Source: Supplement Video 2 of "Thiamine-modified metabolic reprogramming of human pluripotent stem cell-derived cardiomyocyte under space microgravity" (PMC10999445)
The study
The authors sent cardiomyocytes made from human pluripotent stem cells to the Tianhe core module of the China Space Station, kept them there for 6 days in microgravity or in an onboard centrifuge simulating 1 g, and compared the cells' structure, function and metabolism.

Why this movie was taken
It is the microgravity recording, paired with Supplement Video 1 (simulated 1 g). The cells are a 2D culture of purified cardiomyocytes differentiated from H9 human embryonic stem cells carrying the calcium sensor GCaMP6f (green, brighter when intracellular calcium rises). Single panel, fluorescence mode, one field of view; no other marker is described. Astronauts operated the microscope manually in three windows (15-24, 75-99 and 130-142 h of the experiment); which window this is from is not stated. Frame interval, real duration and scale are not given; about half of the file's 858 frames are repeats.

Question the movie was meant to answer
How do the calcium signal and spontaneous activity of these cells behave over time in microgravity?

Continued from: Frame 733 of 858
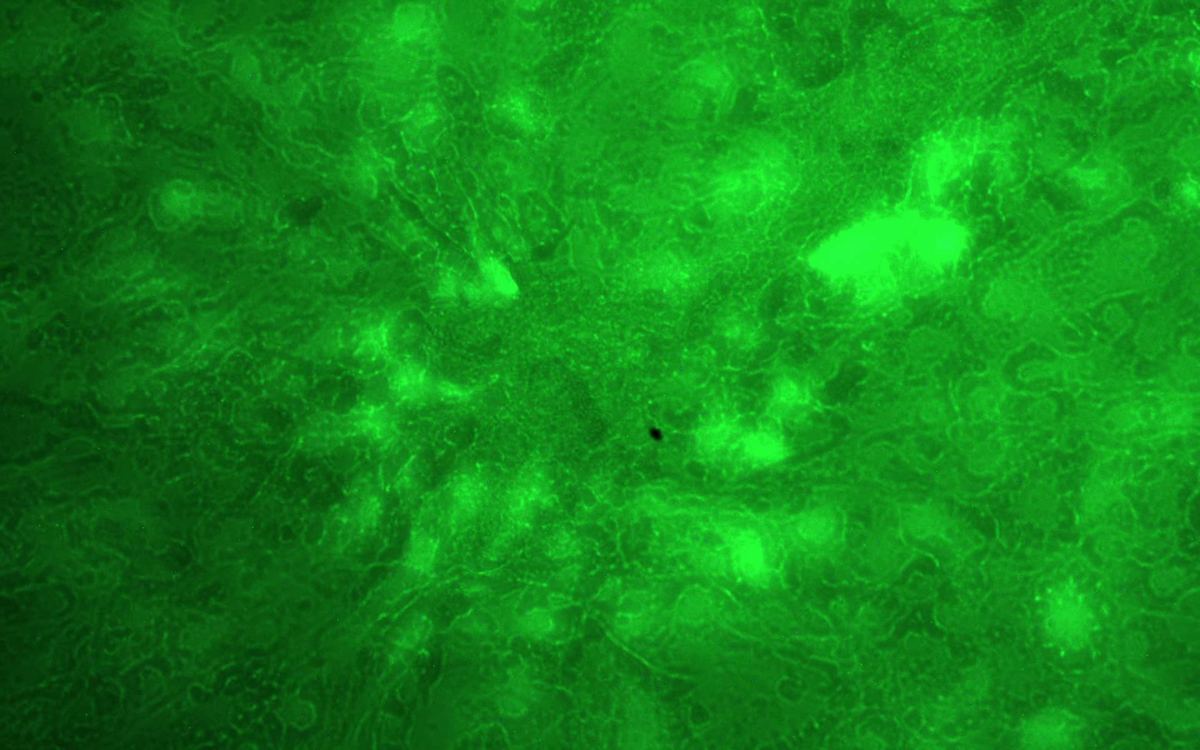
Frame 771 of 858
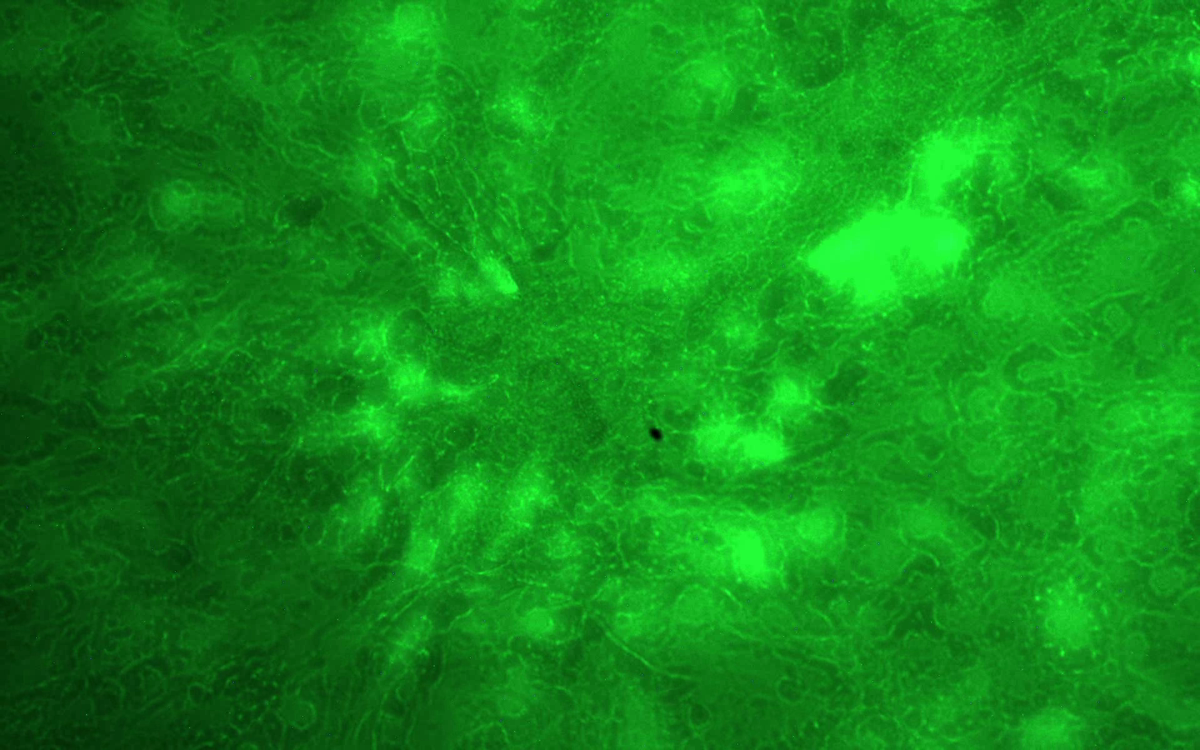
The sheet fires another full transient, and by frame 771 its cells have again cleared most of that calcium. The wedge-shaped and tapering cells are at their low at frame 755 but nearly saturated by 757, so much of the release fits between two neighbouring images, too coarse to show which of these two led.

The cluster and the cells across the central area have risen only partly at 757 and reach full brightness by 760, still consistent with coupled spread. Clearance is steep until about 765-768, then slower, with the fan beside the wedge slightly ahead.

The wedge is less advanced at 755 than at 733, a step no larger than the spacing of images. A similar low-to-flare step at 317-319 lies 438 frames earlier, or 20 cycles averaging about 21.9 frames. The pacemaker cells therefore keep a stable rate, with no real run of late beats.

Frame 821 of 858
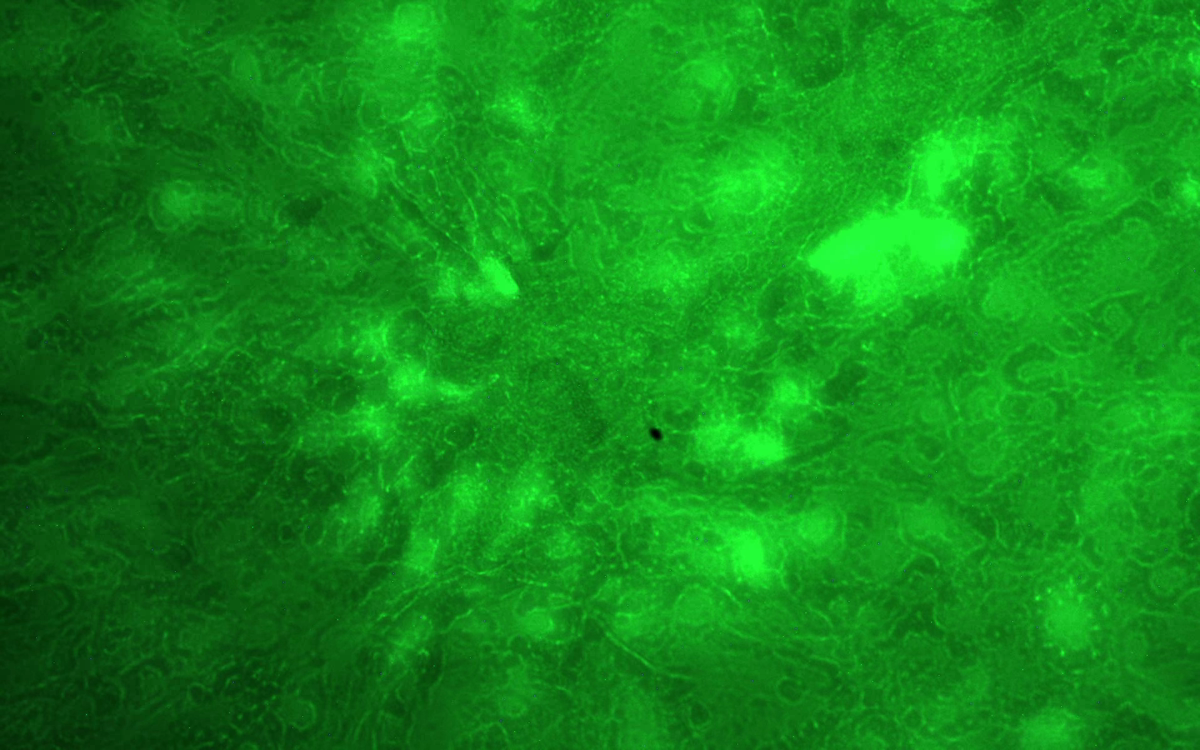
The sheet completes further transients and begins another beat on time. The wedge-shaped cell was still at its low at frame 755, and three cycles later, at 821, it has begun to brighten; frame 821 is in turn less advanced than 799. A cycle of just under 22 frames caught by images about two frames apart gives exactly such differences, so they need no change in the pacemaker cells.

Much of the release fits between 799 and 802. By 805 the fan beside the wedge is fading while cells across the central area remain bright, again consistent with coupled spread. The wedge and tapering cells have cleared most of their calcium by about 815 and go on falling to a low near 819, whereas the tissue around the large cluster is still dimming at 821 as the wedge rises.

The cluster has nevertheless joined each beat followed closely, with no visible conduction block. The unsaturated tissue around it reaches a similar peak at 759 and 803, so there is no sign of alternating strong and weak beats there, although the clipped core of the cluster could hide small ones.

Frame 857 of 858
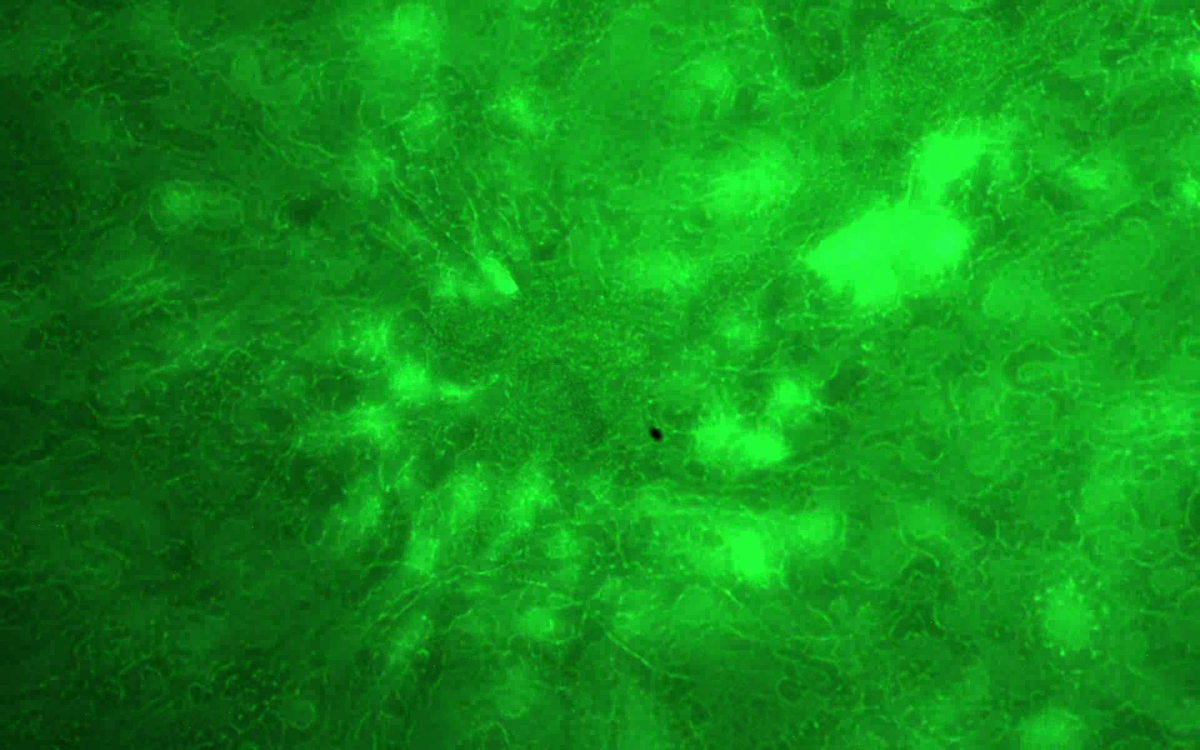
The sheet fires one last transient and is clearing its calcium as the recording ends, so it stays spontaneously active and coordinated throughout. The wedge-shaped and tapering cells are close to their low at frame 841 and nearly saturated by 843, while the large cluster and the cells across the central area keep gaining until about 847. By 857 the fan and the tissue around the cluster have each lost about four-fifths of their rise, while the wedge and tapering cells, clipped at the peak, still stand well above their low. The order of rise again fits spread from the wedge side, and recovery is similar on both sides.

A similar low-to-flare step at 317-319 lies 524 frames earlier, about 24 cycles averaging 21.8 frames. The upstrokes never stray further from an even beat than the spacing of images allows, which indicates stable automaticity with no arrhythmia evident. The resting level and the peak are both several percent brighter than at the start, but the transients are no larger, and the nearly silent areas brighten too.

This shows that microgravity is compatible with rhythmic, probably gap-junction-coupled calcium cycling. Whether it alters rate, transient size or clearance needs matched 1 g recordings and a known frame interval; slower changes over days would escape this one window.

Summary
The sheet of human cardiomyocytes paces itself. Spontaneous depolarisation probably opens L-type channels, ryanodine receptors release stored calcium, and SERCA and the sodium-calcium exchanger clear it; GCaMP6f reports only the resulting calcium cycle, and its own slow unbinding lengthens the fall (PMC5138832). The movie opens in the decay of one transient (frames 1-11). Thirty-nine upstrokes then follow, about 21.9 frames apart, with none missed or extra. Most of each rise takes a few frames (317-319, 755-757, 841-843), whereas the fall takes a dozen or more, steep and then slow (697-709).

Excitation crosses the field as a smooth front. The wedge side, out to the field edge, rises first, and the corner beyond the large cluster rises last, roughly 1.5-2 frames or 8% of a cycle later. This fits gap-junction spread from a stable pacemaker, probably outside the field. Tissue on both sides then recovers at much the same rate. Each transient is accompanied by texture shifts mostly below a pixel, probably weak contraction. The sheet was still cycling at 857.

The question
The movie answers this partly. Within this microgravity recording the cells are spontaneously active and cycle calcium regularly and together. Single upstrokes seem to come up to about a frame early or late, but a new image arrives only every 2.1 frames or so. A perfectly even beat sampled that way reproduces almost all of this scatter, so the apparent late runs (581-603, 711-755) are not pacemaker changes. Remaining variation is at most about 0.5% of a cycle. Transient size stays constant in unsaturated tissue, without alternation, and I saw no pause, out-of-turn flare or slowing.

Resting level and peak both creep up, by about 8% and 6%. Nearly silent areas brighten as well, and the 1 g movie shows the same creep, so it is probably illumination or sensor rather than calcium overload or a microgravity effect.

The 1 g movie is equally regular, with about 20.1 frames per beat. Because both files renew their image at the same spacing, this microgravity field would beat about 8% more slowly if the camera rates were equal. With one field each and no stated frame interval, that cannot be credited to gravity. Beats per minute, true kinetics and change over days are also out of reach.

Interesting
First, the wedge side leads the side beyond the large cluster in every beat examined (165, 383, 493, 821), and onset times form a smooth gradient. I am confident of the order and fairly confident that it is conduction rather than fixed cell kinetics. Fast voltage mapping, pacing from the opposite side and gap-junction block would test it.

Second, the large cluster looks slow to dim (330, 440), but unsaturated tissue around it recovers as fast as the fan on the wedge side. The cluster is bright between beats and clips at its peak, so slower SERCA activity there is not supported. Unsaturated ratiometric imaging would settle it.

Third, the granular central area rises only about 6% per beat, an edge patch about 16% while its neighbours rise 40-50%, and a dark patch at the opposite edge about 2% (205-213, 231-239, 650). They may contain non-myocytes, weakly cycling cardiomyocytes or thin, sensor-poor cytoplasm, with some of the small signal being blur from neighbours. Troponin, vimentin and connexin-43 staining with voltage imaging would identify the cells and show whether they conduct.

